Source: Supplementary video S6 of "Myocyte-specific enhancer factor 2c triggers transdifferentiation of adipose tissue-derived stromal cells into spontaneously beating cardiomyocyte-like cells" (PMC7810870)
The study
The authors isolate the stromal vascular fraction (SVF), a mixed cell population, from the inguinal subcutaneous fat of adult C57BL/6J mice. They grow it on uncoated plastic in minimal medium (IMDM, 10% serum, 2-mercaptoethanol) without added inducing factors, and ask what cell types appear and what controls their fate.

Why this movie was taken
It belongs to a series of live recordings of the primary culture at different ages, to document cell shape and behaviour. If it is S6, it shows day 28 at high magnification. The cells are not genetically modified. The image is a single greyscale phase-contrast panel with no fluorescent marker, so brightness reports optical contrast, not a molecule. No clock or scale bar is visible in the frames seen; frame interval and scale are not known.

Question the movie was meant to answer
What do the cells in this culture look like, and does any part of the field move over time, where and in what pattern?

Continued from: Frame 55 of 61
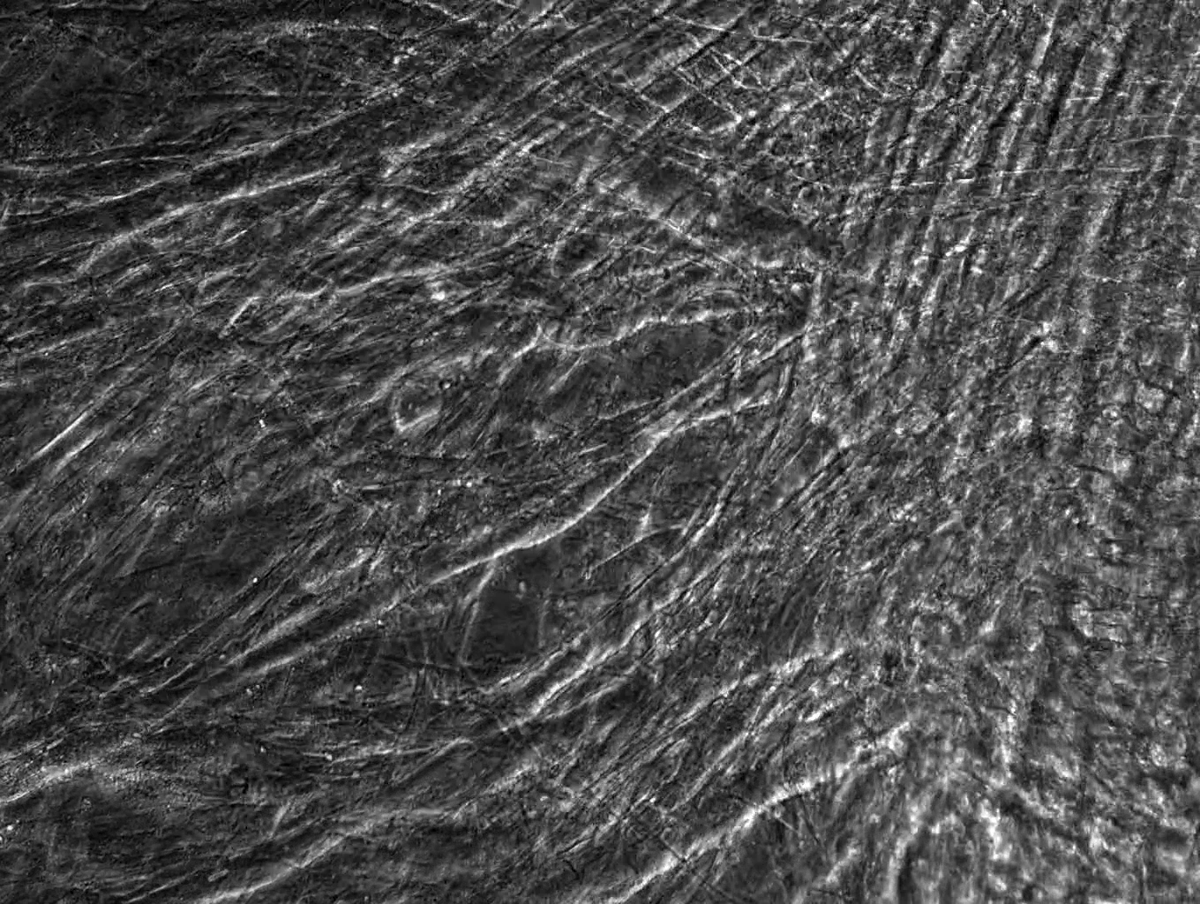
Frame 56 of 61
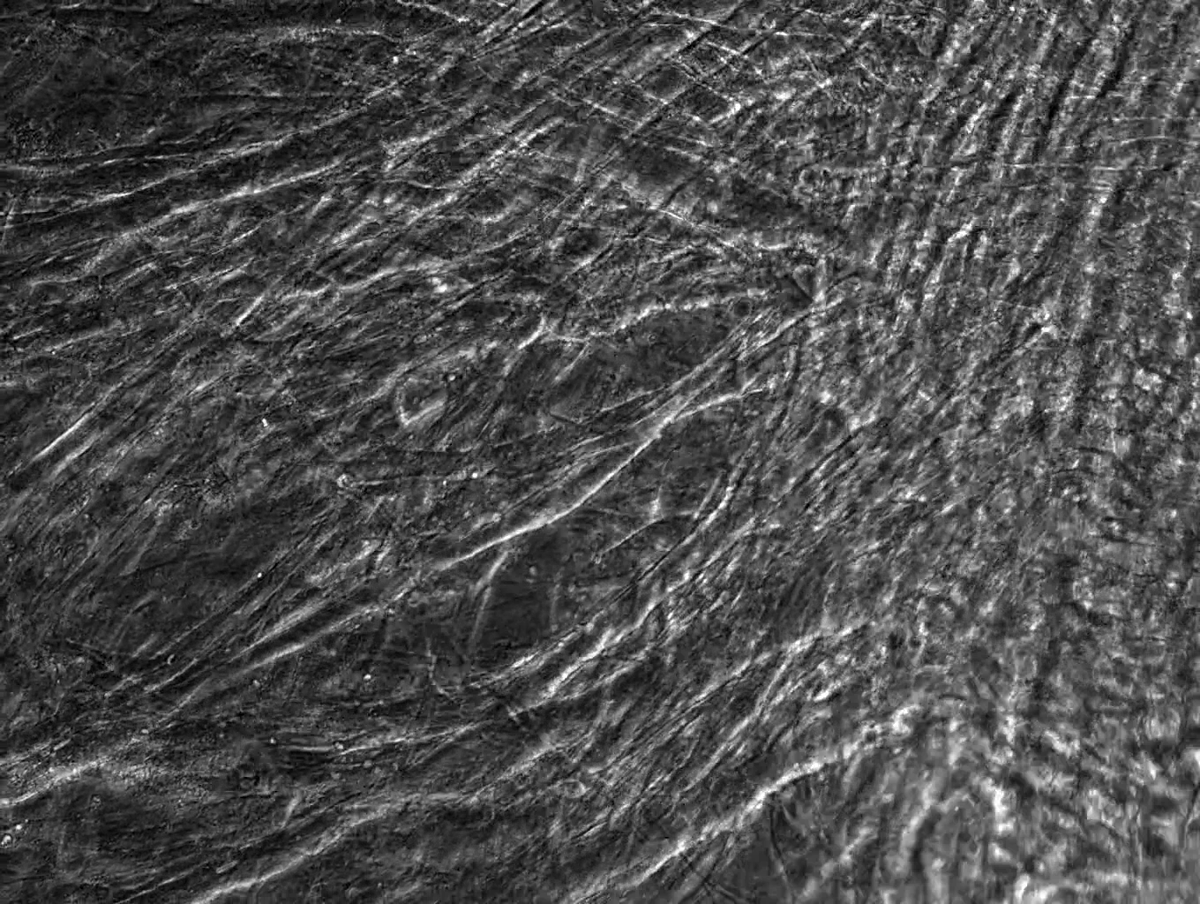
The contractile region pulls again, a seventh twitch, from a sheet that was nearly at rest. At frame 55 only about a tenth of the sixth pull remained. By frame 56 the granular flank and the inner ends of the thick lower and central strands have moved back toward the straight parallel bundles by almost the full usual distance, while the outer strands and far tissue shift much less.

Passive recoil cannot reverse itself like this, and a soft, wet sheet should be too damped to rebound, so actomyosin force has probably been renewed by another calcium rise. The position reached is close to that of the sixth pull, so there is no sign of summed force. Similar endpoints after different rests suggest that each trigger recruits about the same coupled cells.

The pull comes three frames after the sixth in the file, but samples appear to be missing between them, so this does not show that the cells are firing faster. Without a frame interval it does not identify the muscle type.

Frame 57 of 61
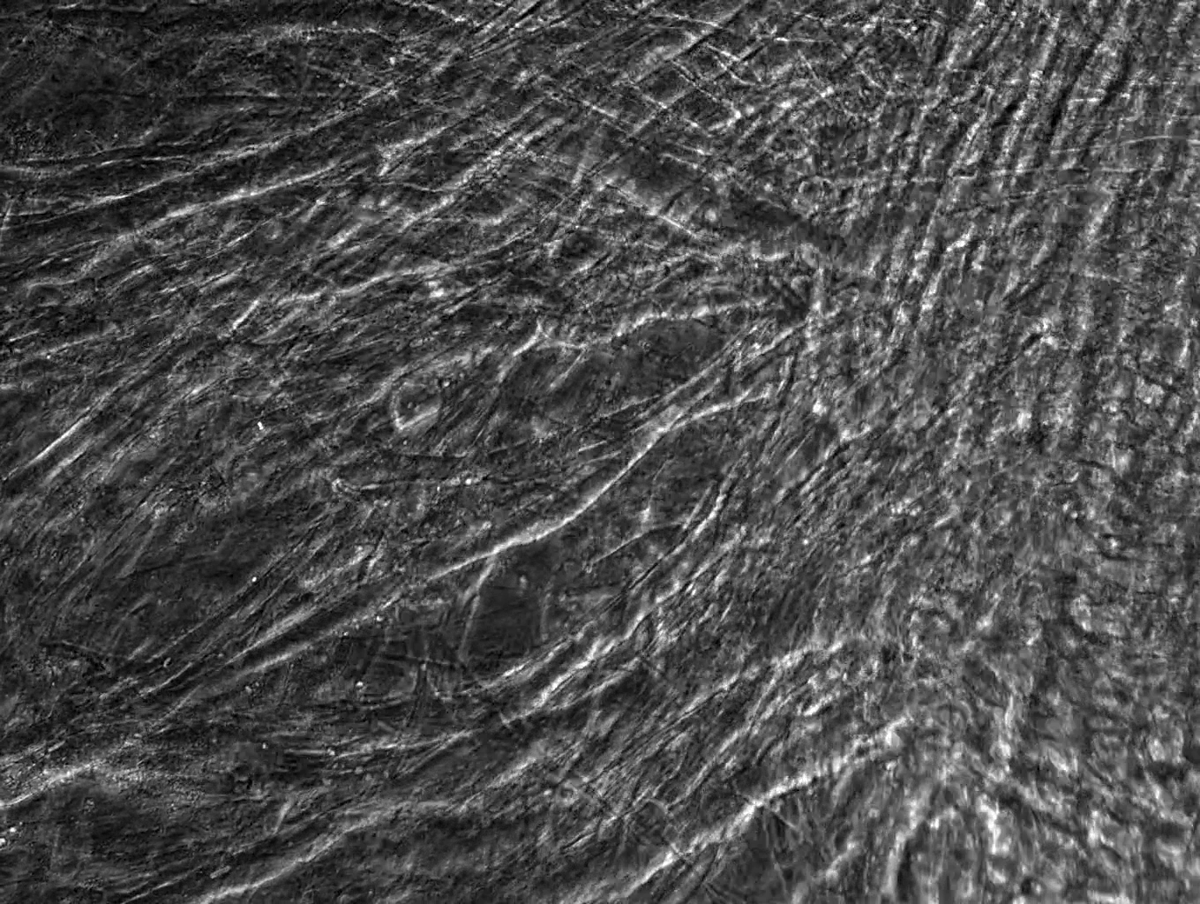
The contractile region is already relaxing from its seventh pull, with about two thirds of the shortening undone by the next frame. The granular flank and the inner ends of the thick lower and central strands slide away from the straight parallel bundles. The lower ends of those bundles move the same way by a smaller amount, while the far tissue moves little.

The pull is again a single twitch rather than a sustained contraction: calcium was probably cleared, letting cross-bridges detach and the stretched matrix draw the sheet back. No hold at the peak is visible, unlike the fifth pull. A briefer calcium rise could do this, but the single step matches about three steps of the earlier recoils, so the peak and early relaxation were more likely skipped.

Recoil along the usual route shows the same elastic load was engaged, but not whether the same cells fired. Some lengthwise smearing remains in the lower flank, so the return is probably still under way.

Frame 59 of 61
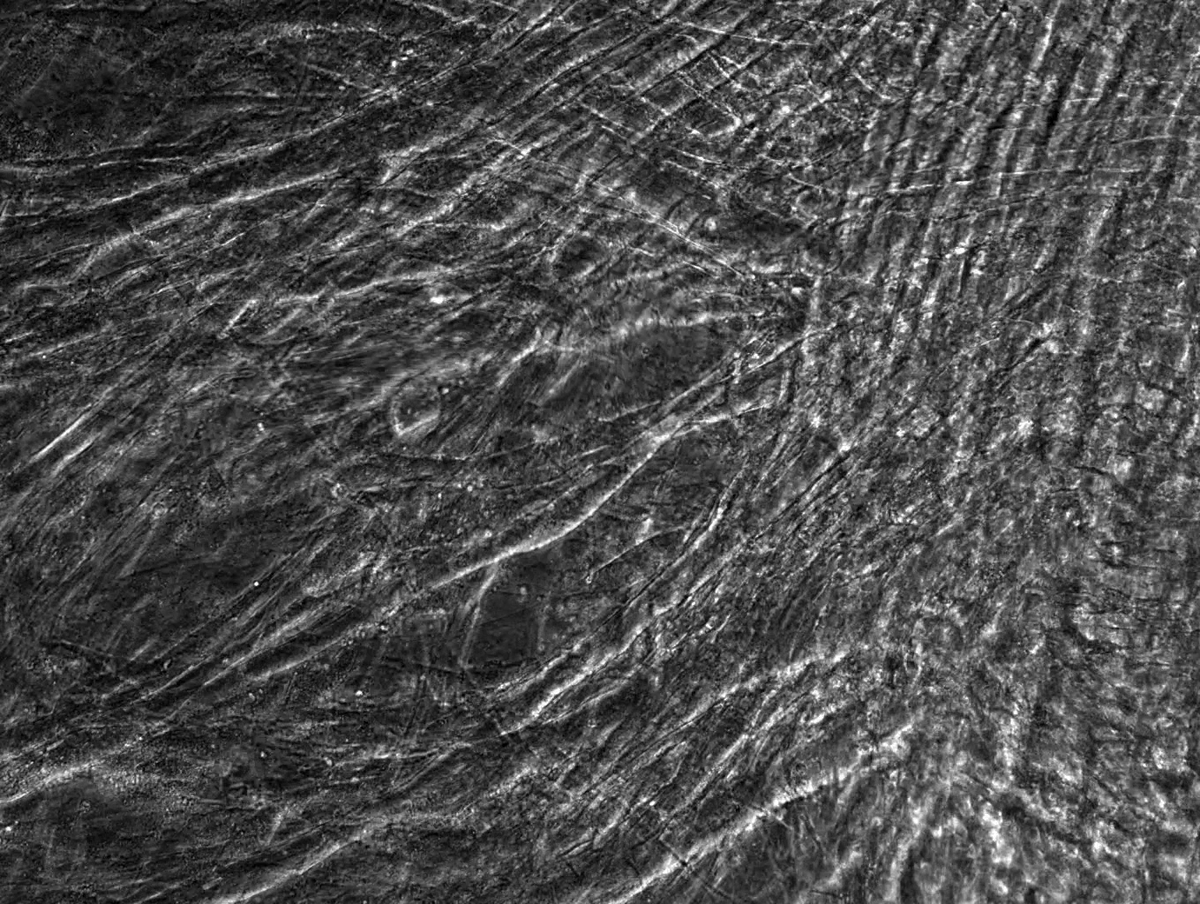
The contractile region finishes relaxing from its seventh pull and is back at rest by frame 59, with no eighth twitch. Most of the remaining third of the return happens by frame 58, when the granular flank and the inner ends of the central and neighbouring oblique strands slide away from the straight parallel bundles. By frame 59 they shift only a little farther, while the outer strands and far tissue move less, so the remaining smear at frame 57 was indeed recoil in progress.

A return that slows toward its end is what a damped elastic sheet should do once calcium has fallen and most cross-bridges have let go: the stretched matrix pulls less as it nears balance with its anchors. The earlier recoils ended in the same way and at the same resting position, so repeated twitching leaves no obvious lasting shortening and relaxation still looks effective. The granular flank regains cell-scale detail and its crosswise lines, consistent with slowing, although compression may exaggerate the sharpening.

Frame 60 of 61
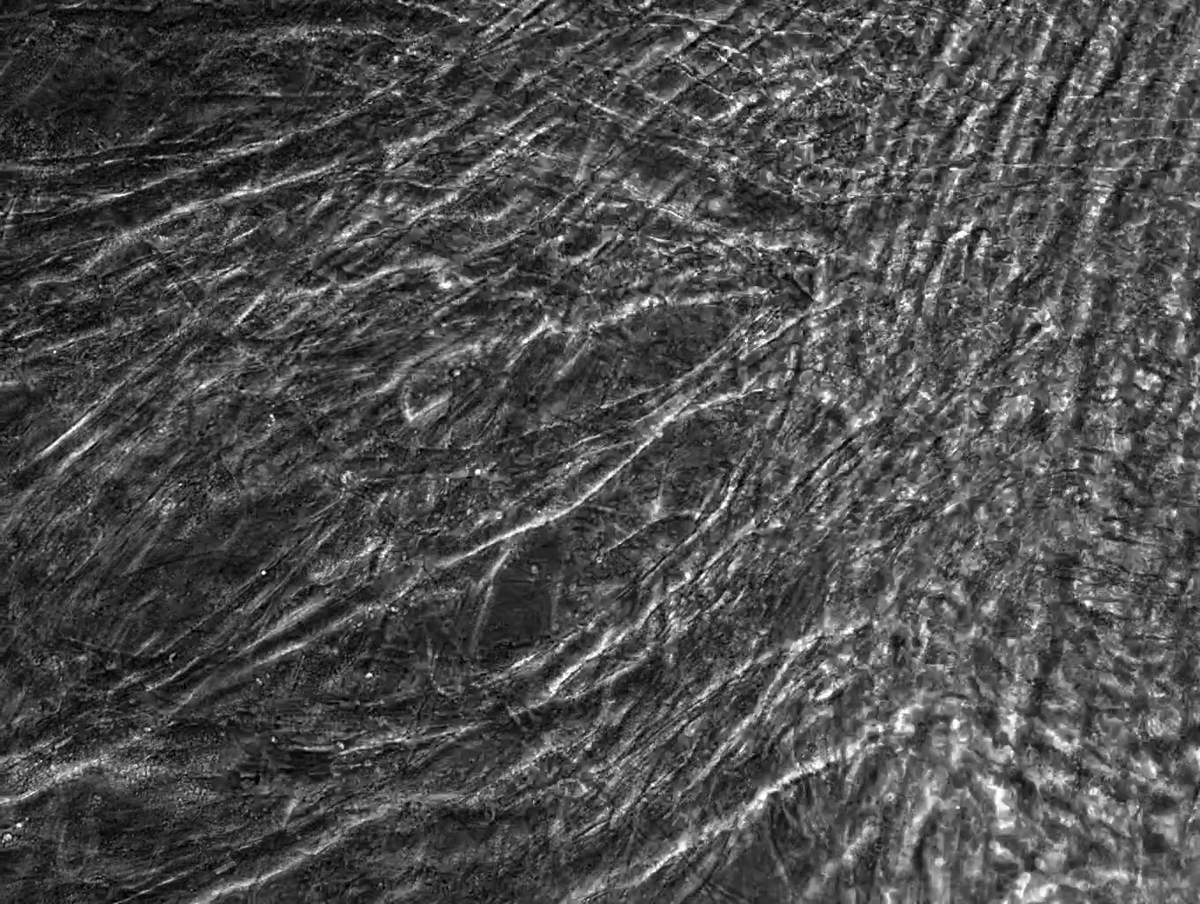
The contractile region fires an eighth time, after the sheet had come back to rest. Within one frame the flank, the inner ends of the central and thick lower strands, and the thinner strands between them jump toward the straight parallel bundles, while the outer strands and far tissue move much less. The displacement is close to that of most earlier pulls, as expected if another calcium rise has renewed actomyosin force in the same coupled cells against the same anchored load.

The last three gaps look short in the file, at about six, three and four frames, but the late recoils advance by several earlier steps at a time. Samples are therefore probably missing, and these gaps cannot be read as a burst or as a rise in excitability.

The thinner strands move only slightly farther than the central strand, so strands and flank still behave as one connected sheet rather than as layers sliding apart. The bundles and flank again shorten along their length. The flank's coarse, patchy texture probably reflects motion and compression rather than cell rearrangement.

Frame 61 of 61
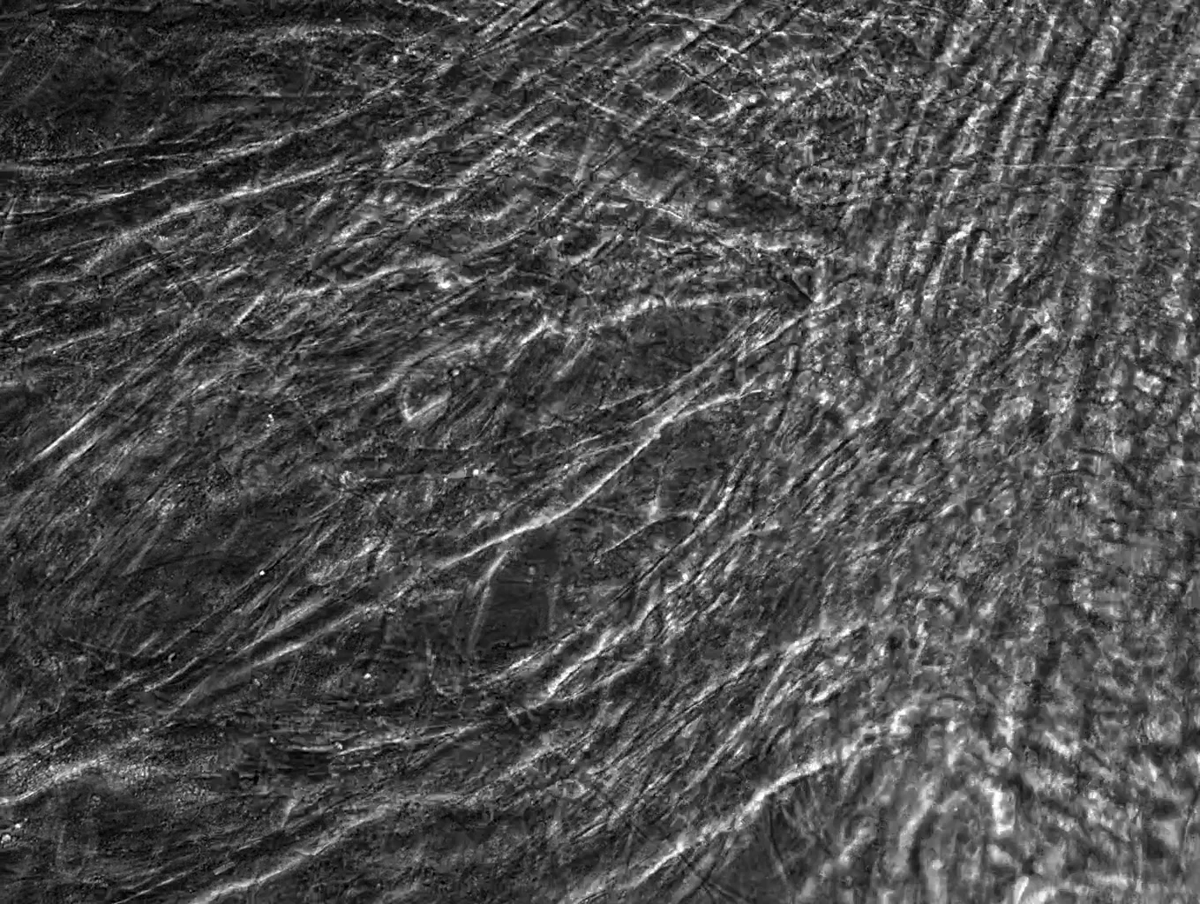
The contractile region has just begun to relax after the eighth pull, giving back about a tenth of its shortening. The flank and the inner ends of the central and thick lower strands slip slightly away from the straight parallel bundles, while the far tissue stays put. A gentle start like this also opened the earlier recoils, as expected while cross-bridges still bear force before calcium is cleared. The recording ends before a full recoil.

Overall, part of this stromal culture twitches spontaneously: fast pulls and slower elastic returns follow one repeated route, at irregular intervals and with nearly equal size. The dense flank and its straight bundles shorten by about 3% along their length and draw the oblique strands after them, stretching the strands' outer parts. This favours excitable, muscle-like cells over stromal traction. Whether they are skeletal, cardiac-like or smooth muscle would need striation or marker staining, and calcium imaging could show which cells fire first.

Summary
This dense culture behaves as a contractile column tied to an elastic sheet. The straight parallel bundles and the granular flank that continues them each shorten by about 3% along their length, probably when calcium activates actomyosin, and draw the inner ends of the oblique strands after them. The far tissue stays better anchored, and stretched cells and matrix then return the sheet. The tissue was already pulling at frame 1, then recoiled and rested until frame 17. It pulled again around frames 18, 24, 34, 47, 53, 56 and 60, along the same route and to nearly the same peak. Pulls took one or two frames, and well-sampled returns took about eight. The third pull began with about a third of the previous shortening left, without summing; the others began at or near rest. No lasting rearrangement or tearing was visible. Calcium and voltage were not imaged here, so this mechanism is inferred from motion. Real time intervals are unknown.

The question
The movie answers this partly. The cells form a layered sheet of long, thin bundles and crossing strands; nuclei, striations and obvious adipocytes are not resolved. A large part of the sheet clearly moves: the granular flank and inner strand ends jump toward the straight bundles, displacement fades toward the far tissue and the far end of the bundles, and the sheet slides back. A low-magnification day 28 recording shows the same field, with a rounded dense cluster beside the column. The pattern is repeated but irregular. The first three gaps are about 17, 6 and 10 frames. Later ones are 13, 6, 3 and 4 frames in the file, but the late recoils jump by two to four earlier steps at a time, so samples are probably missing. The true gaps were then at least about 16, 12, 6 and 8. This favours spontaneous muscle-like twitching over slow stromal traction, but does not identify the muscle type. In other mouse SVF cultures, spontaneously beating thick, multinucleated tube-shaped cells had a cardiac-like contractile phenotype (PMC4206990).

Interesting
1. Peaks are nearly equal after long and short rests, even when the third pull started before full relaxation. Each trigger may therefore recruit the same coupled cells, all or none. Confidence is moderate. Fast calcium and voltage imaging, with and without gap-junction blockers or sodium- or calcium-channel blockers, could test it. Evenly timed frames are needed before any change in rate is claimed.

2. The thick central strand looks like a myotube. Its outer half is stretched by about 2% in each pull, while its inner half becomes about 2% shorter, so it may be partly contractile or merely squeezed by its neighbours. Confidence is low. In a companion calcium recording of a beating day 28 cluster, in another field, long strands brighten at irregular intervals, nearly in step, so strand-shaped cells can be active in this culture. Calcium imaging of this field followed by staining for sarcomeric and smooth muscle proteins, or laser cutting the strand, could decide.

3. Fine crosswise lines on the flank are present at rest and persist through pulling and recoil. They could be fixed folds, cell edges or a crossing matrix layer. Confidence is moderate that contraction does not create them, but low about their identity. Focus stacks, collagen imaging and actin staining, before and after blocking myosin, could distinguish these.

